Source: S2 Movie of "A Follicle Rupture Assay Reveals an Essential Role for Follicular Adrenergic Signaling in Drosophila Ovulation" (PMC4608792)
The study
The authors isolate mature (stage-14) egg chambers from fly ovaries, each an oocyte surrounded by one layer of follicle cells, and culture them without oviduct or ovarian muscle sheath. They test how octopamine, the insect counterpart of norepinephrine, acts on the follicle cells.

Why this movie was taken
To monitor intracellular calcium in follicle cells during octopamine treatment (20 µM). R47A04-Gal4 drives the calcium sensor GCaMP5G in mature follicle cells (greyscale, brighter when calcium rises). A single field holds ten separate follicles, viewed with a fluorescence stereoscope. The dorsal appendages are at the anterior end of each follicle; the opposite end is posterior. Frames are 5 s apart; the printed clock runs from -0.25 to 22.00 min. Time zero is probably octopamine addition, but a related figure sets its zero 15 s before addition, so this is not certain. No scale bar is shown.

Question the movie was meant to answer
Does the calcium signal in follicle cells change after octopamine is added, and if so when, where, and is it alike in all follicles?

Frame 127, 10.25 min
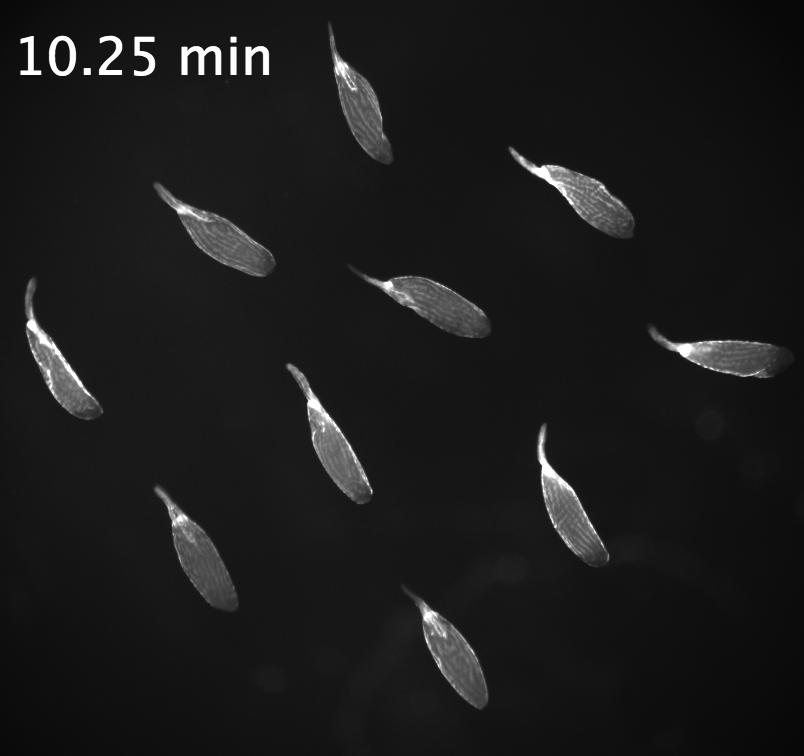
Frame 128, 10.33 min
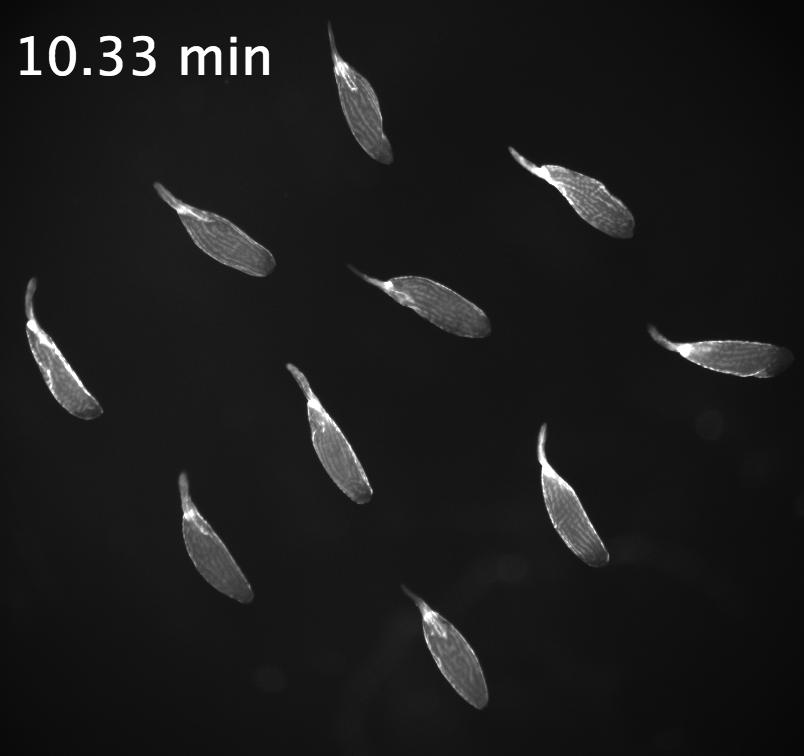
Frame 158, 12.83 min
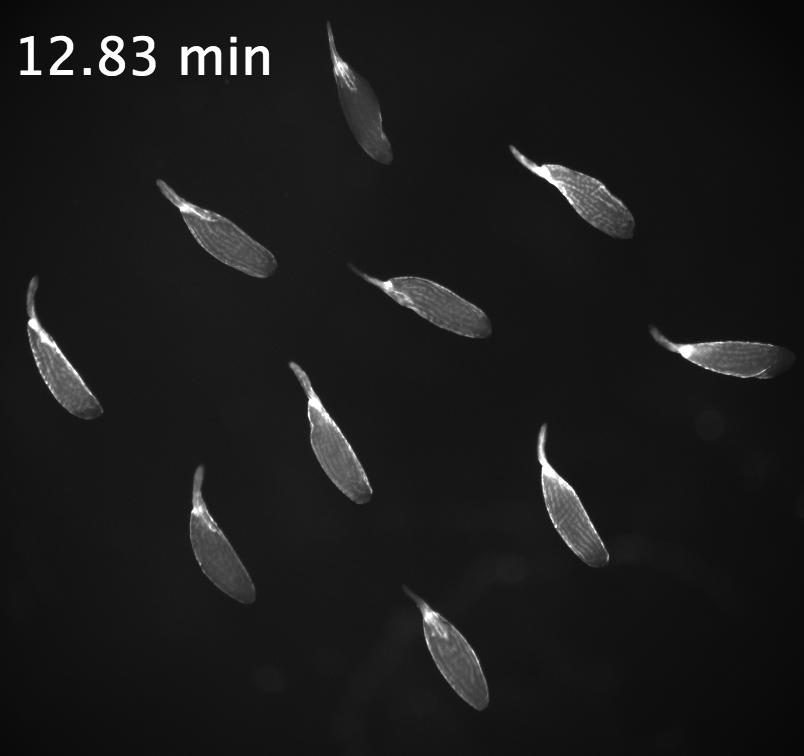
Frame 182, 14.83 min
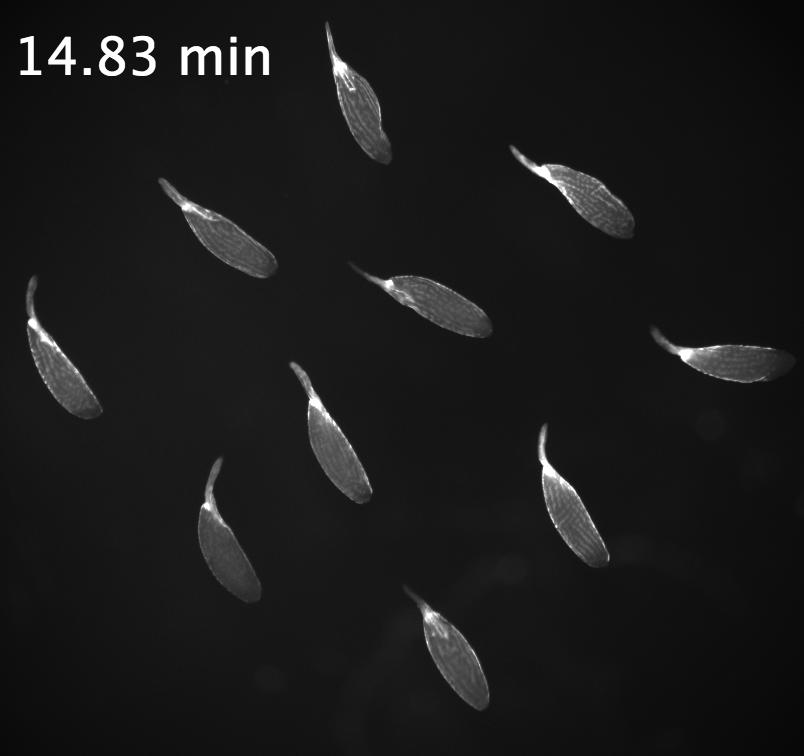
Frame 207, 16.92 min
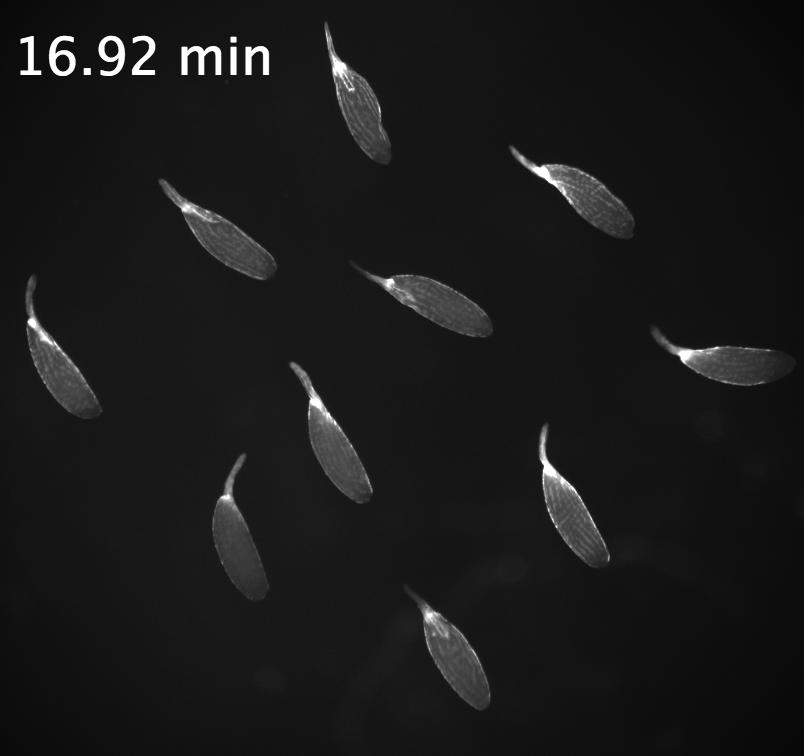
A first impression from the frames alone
Dents disappear one follicle at a time, roughly in the order the layers responded. Seen: the edge follicle's concave flank fills out at about 10.5-12.4 min, the lower central follicle's notch is visible at 12.42 min and largely smoothed by 13.67 min, and the last responder's notch is gone by about 18.3 min. The first two layers responded near 5.3 min and the last at 7.2 min, so the later responder also rounds later. Known: mature oocytes are dehydrated and swell when they take up water (PMC8331238). Inference: octopamine or follicle-cell calcium may speed water entry into the oocyte, for example by changing the permeability of the layer. Simple swelling in the medium, with dents of different depth, would look the same. Three follicles are too few to establish an order.

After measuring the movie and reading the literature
Thin, dented fly follicles plump up in culture
In this film six of ten fly egg follicles became clearly wider, and four of four dents disappeared, over about 15 minutes after the outer cells lit up with calcium, but without an untreated film nobody can say whether octopamine, the added liquid or time in culture did it.

The decisive test is missing: there is no film of follicles given vehicle alone, so cause cannot be settled here.

The mature fly oocyte waits in the ovary dehydrated and flaccid. In this film some follicles begin thin or dented and finish smooth, and that is real. Four of four dents go: the left-edge flank at about 10-12 min, the lower central notch between about 13.7 and 14.8, the upper right one around 16 and the last responder's at about 18.4. They go in the order in which the layers lit up, a 1 in 24 chance picked after looking, with a lag that grows from about 5 to 10 min.

Six of ten follicles widen by more than 3 pixels, three by less and one narrows; the spread of widths falls from 4.35 to 0.69 pixels. Bright rims move the measured edge by up to 3.8 pixels and five follicles show signs of rolling, so the firm cases of widening are the left-edge, right and lower central follicles.

Did octopamine cause it? In favour, three of ten were nearly constant in width before calcium, and five of ten widened faster in minutes 3-8 after it. Against, the other five did not; gain does not follow calcium onset (rho -0.28), nor do half-times (rho 0.32, n=6), and the last responder barely widened in its first five minutes. Calcium onset also runs from the bottom of the field to the top (rho -0.90 with row), the pattern expected if liquid arrived from below. Anything in that liquid, including lower osmolarity, would give the same order.

In the one other movie, also with octopamine, two of two isolated follicles widen slowly, but one of two keeps its notch to 40 min. The paper's stills show mostly plump follicles after three hours without octopamine, with calcium buffered, or with less receptor. Octopamine thus seems unnecessary for eventual rounding; speed is untested.

The passages found use the movie only for calcium timing; S7, the figure of this experiment, shows a follicle filling out without comment. Swelling in hypotonic buffer is known, and reported absent in Schneider's medium, which also tells against easy passive uptake. What is left as new is the description of rounding inside an intact layer in one film. Best reading, about 55%: rehydration from medium or added liquid to a limit set by the eggshell. An octopamine effect on it stays possible, at about 15-20%.

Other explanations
1. Octopamine or follicle-cell calcium speeds water entry (about 20%). For: 5 of 10 widen faster in minutes 3-8 after calcium; 4 of 4 dents in calcium order. Against: the other 5 of 10 do not; gain unrelated to onset (rho -0.28); half-times of slow widening unrelated to onset (rho 0.32, p 0.54, n=6); lag not constant; A did not accelerate for 5 min. Test needed: vehicle and Oamb controls; not available.
2. The added liquid, and not octopamine, drives swelling (part of the 55%). Calcium onset runs from the bottom of the field to the top (rho -0.90 with row; plane fit R2 0.85), as expected if liquid arrived from below (inference), so dent order and calcium order would match without one causing the other. Volume and vehicle were not found in the source passages read; a later paper of the group adds 10 µL.
3. Contraction of the follicle layer rounds a flaccid oocyte without water (about 10%). For: calcium rise; E shortens as it widens. Against: approximate volume rises in 9 of 10 between lit states, assuming a circular cross-section, which a flattened or dented follicle violates.
4. Rolling or edge error as the main cause (about 15%). For: rolling signs in 5 of 10; edge shifts up to 3.8 px, so H, D, B and C gains, and half of J's, could be this. Against: E, F and G gain 5.8-8.7 px after lighting up, and dents in E, G, B, A vanish by eye with the surface pattern largely in place.

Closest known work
Nearest: PMC8331238 (opened): dehydrated mature oocytes gain volume and round their poles in hypotonic activation buffer (260 mOsm). Same: swelling of isolated mature chambers. Left as new: rounding seen after octopamine, inside an intact lit layer, in Grace's-based medium, as a description of one film only; the cause is untested.
PMC4400597 (opened): eggs shrivelled before and turgid after activation; swell in buffer or water, not in Schneider's. Differs: no octopamine, calcium in the oocyte.
PMC5768419 (opened): same GCaMP5G assay; fully mature chambers skinnier and dehydrated; no swelling after octopamine in passages found.
PMC10917510 (opened): octopamine receptors, OAMB in follicle cells; no swelling found.
PMC11567896 (abstract only): mouse follicles expand by osmotic influx at ovulation.
PMC6065002 (abstract only): ROS in octopamine-induced rupture; shape not mentioned in the abstract shown.

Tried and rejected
Thresholded area: jumps with brightness at calcium onset. Local half-max outlines: noisy, length depends on where the appendage is cut; its rise from first to last minutes in ten of ten is confounded by lighting, so only the 8 to 21 min comparison is kept (9 of 10). Concavity before calcium: the hull catches the appendage. Rho 1.0 for five dents: J was no dent, G timed by eye. Narrowing before widening in C, D, H and I: coincides with stripe shifts and steps, taken as rolling, not proved. Two-segment break times: slopes too mixed to date a start. Onset test of half-times: no relation.

